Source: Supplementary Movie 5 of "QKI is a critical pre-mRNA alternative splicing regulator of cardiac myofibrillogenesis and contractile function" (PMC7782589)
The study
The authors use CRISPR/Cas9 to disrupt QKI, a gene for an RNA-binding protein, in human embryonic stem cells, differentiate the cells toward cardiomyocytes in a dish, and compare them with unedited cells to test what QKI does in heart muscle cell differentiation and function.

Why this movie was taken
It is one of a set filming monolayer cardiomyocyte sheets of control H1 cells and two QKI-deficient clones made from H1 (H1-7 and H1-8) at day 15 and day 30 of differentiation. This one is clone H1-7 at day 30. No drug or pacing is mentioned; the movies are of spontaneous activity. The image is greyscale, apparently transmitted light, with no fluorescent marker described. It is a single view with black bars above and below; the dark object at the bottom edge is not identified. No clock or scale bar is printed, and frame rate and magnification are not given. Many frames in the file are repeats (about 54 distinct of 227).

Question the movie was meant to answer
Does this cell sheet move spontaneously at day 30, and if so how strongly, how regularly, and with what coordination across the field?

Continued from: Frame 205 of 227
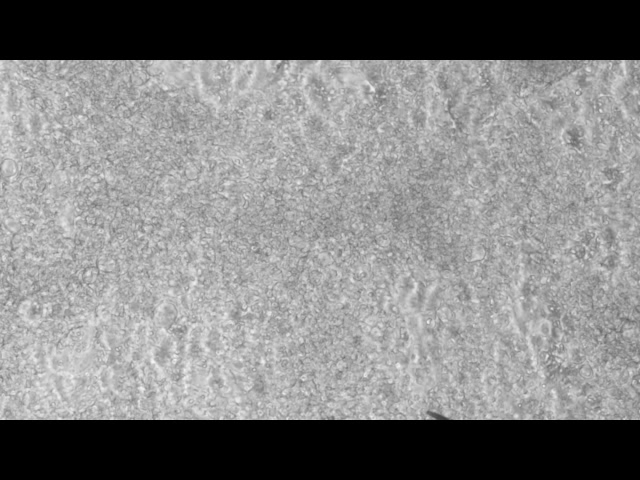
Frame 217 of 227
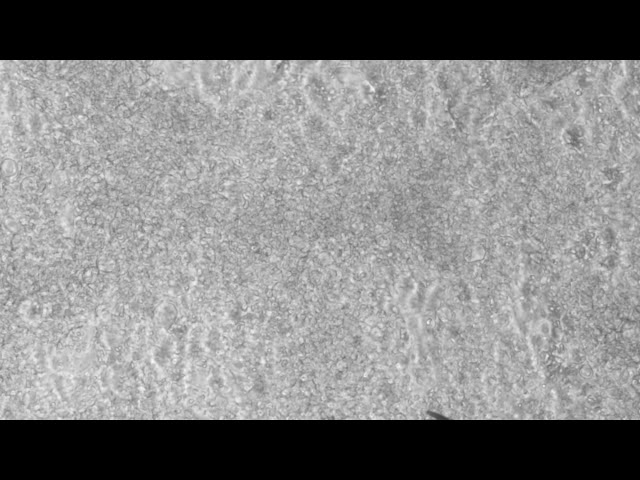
A fourth weak contraction begins. At frame 216 the tissue around the forked ridge is pulled from fork toward stem, and by frame 217 the displacement is about 0.06% of the field's width, close to that at the start of the film. The patch near the uppermost dark clump joins strongly at frame 217, and the small patch on the opposite flank is only beginning to move, repeating the order of the second twitch. The dense centre barely shifts.

The onset comes 72 frames after the third, which came 72 after the second, so the rhythm is slow but regular. A steady interval suggests a working pacemaker, and the same patches moving each time suggest a fixed set of contractile cells, started together to within a few frames but not exactly in step. The weak point in this H1-7 sheet is therefore the size and spread of contraction. The movie cannot say whether weak sarcomeres, too few cardiomyocytes, uneven conduction or firm attachment limits it.

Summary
In a working cardiomyocyte sheet, self-depolarising cells start action potentials, gap junctions spread them, calcium rises, and myosin pulls on actin in the sarcomeres. Cell junctions carry the force, so the layer moves and recoils together. QKI regulates RNA splicing, and in mouse heart its targets include sarcomere, cytoskeletal and calcium-handling transcripts [PMC10202634], so its loss could weaken several of these steps.

This H1-7 sheet at day 30 stayed confluent and attached, and it beat, but very weakly. The film opens with tissue around the forked ridge displaced; it slides back and is nearly at rest by frame 13. New twitches start at the same place, in the same direction, at frames 72, 144 and 216. Each moves the ridge region along its own length by only about 0.05 to 0.08% of the field's width, too little to see easily by eye. In the second, best-sampled twitch the rise takes about five frames and the whole event about 13. Smaller patches, near the uppermost dark clump and on the opposite flank, move in the same events in other directions. The dense centre barely moves. Between twitches all of these return to rest. Compression hid fine detail around frames 145 to 156, so only the ridge could be followed well in the third twitch.

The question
Yes, the sheet moves spontaneously. Strength is very low: the unedited H1 sheet at the same age moves more than ten times further, assuming the same magnification, and over the whole field. Regularity is good for the few beats available, with onsets 72 frames apart twice and a similar interval before. If frame rates match, this is about a third of the H1 rate. Coordination is partial. The patches twitch in the same events and rest together, but they move in different directions and, where it can be measured, peak up to about five frames apart. Beats as long and strong as these are unlikely to have been missed, because fresh images every 12 frames show rest, but briefer or fainter ones could be. The movie cannot separate weak sarcomeres, too few cardiomyocytes, uneven conduction and firm attachment to the dish. Two other sheets help in attributing the weakness to QKI loss: clone H1-8 at day 30 also moves only slightly, and H1-7 at day 15 moves more than here but less than H1.

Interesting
First, a steady rhythm survives while force is tiny. Pacemaking may therefore be less affected than contraction, although the beat is also slow. I am confident of the repeated movement and moderately confident of its regularity, since only four events are seen. Pacing with traction-force measurement would show whether force stays low when excitation is supplied.

Second, contraction is confined to patches, strongest along the forked ridge. The ridge could be bundled muscle, or matrix dragged by muscle beneath it. The focus is clear, but its identity is a guess. Staining for troponin T, α-actinin, collagen and vimentin would distinguish them. Scattered muscle would fit the impaired cardiomyocyte formation seen after QKI knockout in other human embryonic stem cells [PMC9122611].

Third, the patches peak in a similar order in more than one twitch. This could be slow conduction, but rigid dishes alone make sheets with uniform action potentials move unevenly [PMC9299844]. My confidence in the order is moderate because the movements are tiny and many frames are copies. Faster filming with a voltage or calcium dye, and the same cells on a soft gel, would tell electrical from mechanical asynchrony.

